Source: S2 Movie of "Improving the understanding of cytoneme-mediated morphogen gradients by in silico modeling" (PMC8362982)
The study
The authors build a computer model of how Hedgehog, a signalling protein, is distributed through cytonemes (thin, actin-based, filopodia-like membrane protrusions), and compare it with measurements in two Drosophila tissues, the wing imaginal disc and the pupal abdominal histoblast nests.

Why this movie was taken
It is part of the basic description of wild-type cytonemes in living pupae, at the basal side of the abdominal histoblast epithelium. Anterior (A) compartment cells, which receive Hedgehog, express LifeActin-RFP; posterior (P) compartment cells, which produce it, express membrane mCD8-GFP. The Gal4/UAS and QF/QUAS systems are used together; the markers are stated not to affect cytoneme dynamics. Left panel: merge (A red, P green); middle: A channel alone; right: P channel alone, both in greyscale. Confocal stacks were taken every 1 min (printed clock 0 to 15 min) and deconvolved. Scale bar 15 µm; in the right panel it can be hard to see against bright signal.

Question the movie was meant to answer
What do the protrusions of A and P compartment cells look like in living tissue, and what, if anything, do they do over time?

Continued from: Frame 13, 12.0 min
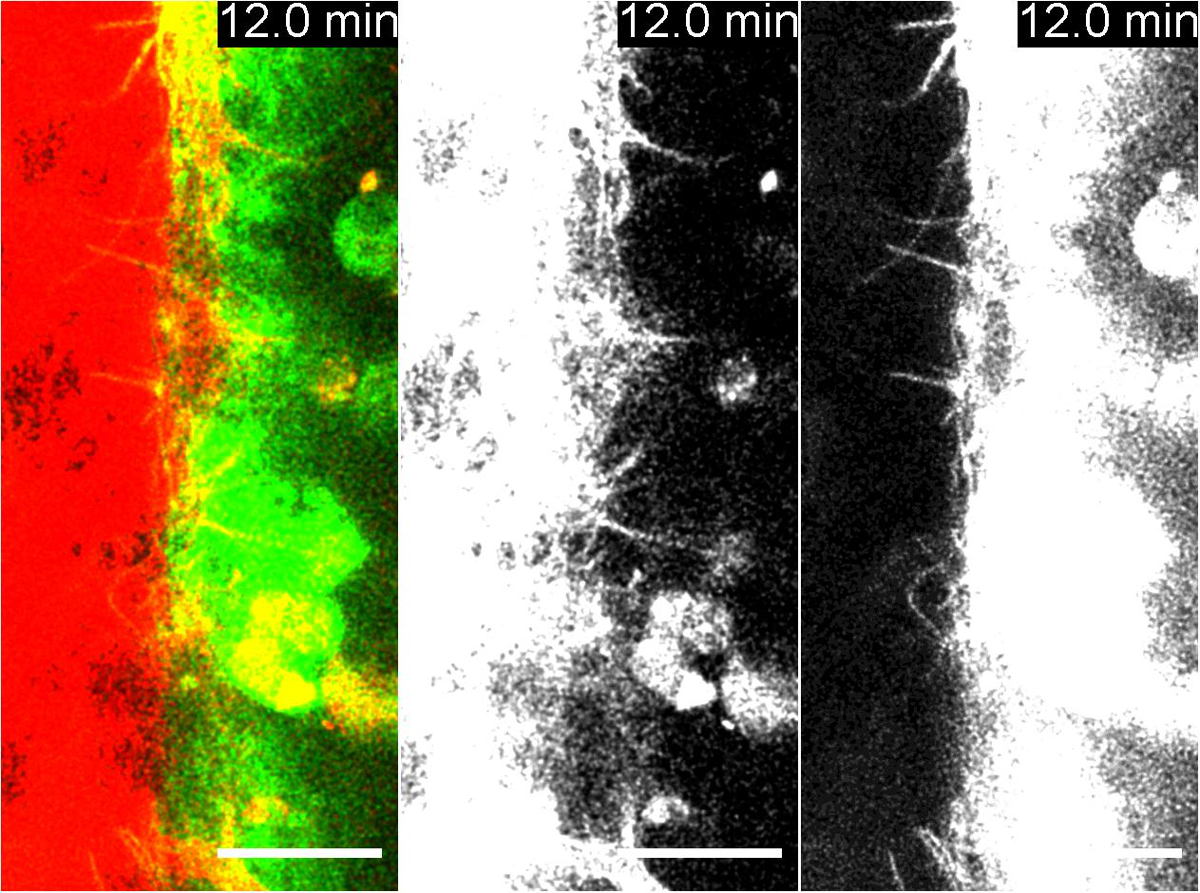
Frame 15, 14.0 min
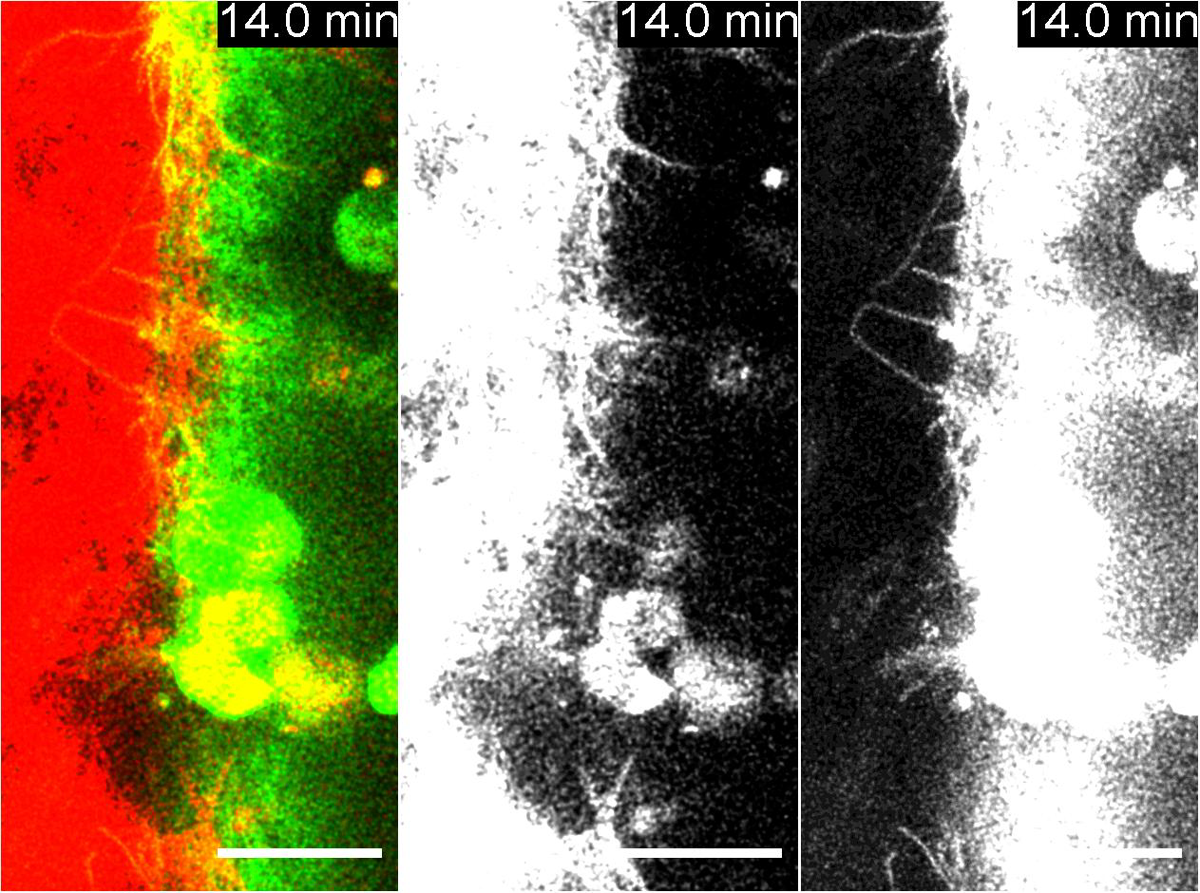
P cytonemes now build a connected loop in A territory. At 13 min three separate straight processes stand in the mid-border group; by 14 min the lower two appear joined in a hairpin reaching about 9 µm. They probably met near their tips, though one folded cytoneme, or processes crossing at different depths, could look alike. The long, faint oblique process, already present at 12 min, shortens by about 2 µm each minute and at 14 min ends within 1–2 µm of the hairpin's bend. It had crossed the straight cytonemes before without joining them, so this nearness need not be a contact. The uppermost P cytoneme grows from about 5 µm at 12 min to 10–11 µm in one minute, then to about 12–13 µm, and arches, while its oblique neighbour withdraws.

The topmost A cytoneme changes little, at about 7–8 µm, but the middle ones shorten and the oblique ones lower down disappear within two minutes.

The gap reopens, reaching roughly 10 µm into A territory, and nearby P loops are lost from view. The labelled bodies beside it again shift about 4 µm toward the A cells, as they did at the first opening. This repeat favours reversible displacement over cell loss; mobile cells such as hemocytes may be pushing on the tissue, or moving passively with it.

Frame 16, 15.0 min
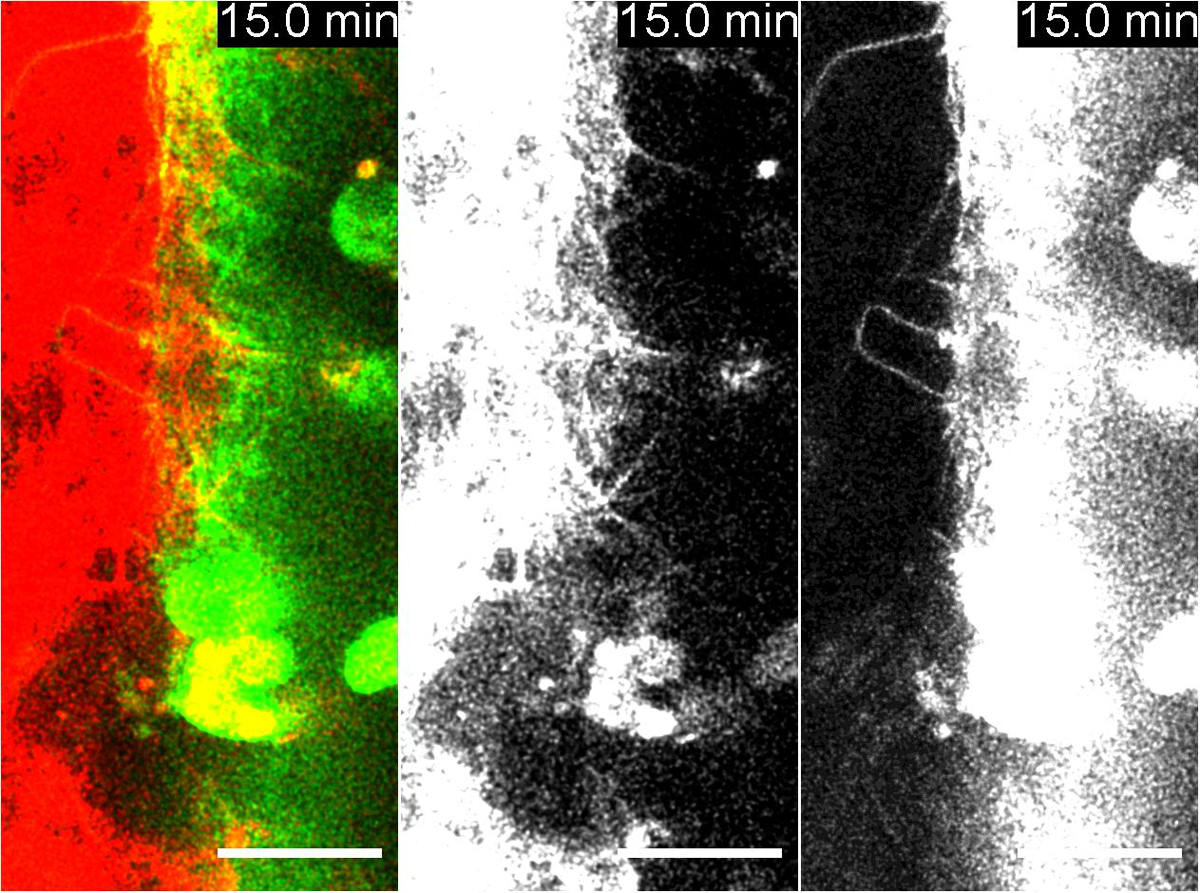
Cytonemes keep remodelling independently to the end. The uppermost P cytoneme grows from 12–13 to at least 16 µm in one minute, bends near its outer end and leaves the field. The P hairpin holds its shape and a reach of about 8 µm, while the oblique process near its bend fades and shortens to about 10 µm, continuing its steady retreat. Any contact between them was brief and not needed to support the loop.

The topmost A cytoneme keeps its 7–8 µm length, a middle one extends by a few micrometres, and a new oblique one of about 7 µm appears above the gap, consistent with rapid actin assembly.

The gap widens by another 3–4 µm into A territory, and the A processes and P loops below it vanish with the dimming, so probably by displacement. The uppermost labelled body beside it shifts about 5 µm along the border while the hairpin stays put. Movement separate from the epithelium favours mobile cells, perhaps hemocytes, although local tissue bending could also carry them.

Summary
At the basal side of the abdominal histoblast epithelium, Hedgehog-producing P cells and Hedgehog-receiving A cells send cytonemes across the compartment border. Work elsewhere supports Hedgehog transfer where such protrusions meet (PMC5565369), so their reach and lifetime should help shape the gradient. Both sides already had cytonemes at 0 min, and they were remodelled throughout, probably by local actin assembly and disassembly. One P cytoneme shortened from about 11 to 7 µm by 2 min, then regrew at about 3 µm/min to at least 15 µm by 5 min; its tip drew back at 7–9 min and it was gone by 10 min. The topmost A cytoneme persisted at about 8–11 µm to 8 min, reached about 16 µm by 10 min, lost its outer part by 11 min and settled at 7–8 µm. P cytonemes formed a hairpin by 14 min, and another grew from about 5 to at least 16 µm between 12 and 15 min. From 5 min, part of the epithelium probably left the imaged volume, partly returned from 8 min, and was displaced again by 14–15 min; labelled bodies beside it moved toward A cells at each opening and slightly back between.

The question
The movie answers the question clearly for appearance and for the presence of dynamics. Cytonemes from both compartments are thin, straight, curved or branched, and mostly about 5–15 µm long (0, 4 and 12 min). They extend, hold, retract and sometimes regrow within minutes, with neighbours out of step (0–4 and 8–12 min); several changed by 5 µm or more in one minute. It answers only partly how fast and how long: one-minute sampling misses quick events, cytonemes can leave the imaged plane, saturated cell bodies hide bases, and the gap removes some from 5 min. P cell mCD8 also fades by about a third away from the gap, through bleaching or a change in depth, so late losses on that side are less certain. It does not show Hedgehog, its transfer or its gradient.

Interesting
1. P cytonemes formed a hairpin in A territory (14–15 min), after a smaller loop near the gap that was taking shape by 10 min. Tip-to-tip contact between P cells could divert membrane from A partners. Confidence is low to moderate, since one folded cytoneme could look alike, and another P process crossed its neighbours at 12–13 min without joining them. Mosaic two-colour P labelling with faster, finer stacks would test this.

2. The topmost A cytoneme's bent extension at 10 min lay within about 0.5 µm of an mCD8 process that was there before it (8 min) and after LifeActin was largely lost (11 min). A cytonemes may grow along P membranes. Confidence is low to moderate, from one case without depth. Split-GFP contact reporters with a separate A membrane marker, or removal of P cytonemes, would test it.

3. Labelled bodies moved about 7–8 µm toward A cells as the gap first opened (4–7 min), back by 1–2 µm as it closed (8–9 min), and about 4 µm forward again as it reopened (12–14 min). A depth stack of what looks like the same nest places such bodies just basal to the epithelium. Hemocytes, which engulf larval cells here (PMC8967408), may push on the tissue and disturb cytoneme contacts. Displacement is fairly likely; the hemocyte role is a guess, since bending tissue could carry the bodies. Deeper stacks with a hemocyte marker, and hemocyte ablation, would test it.

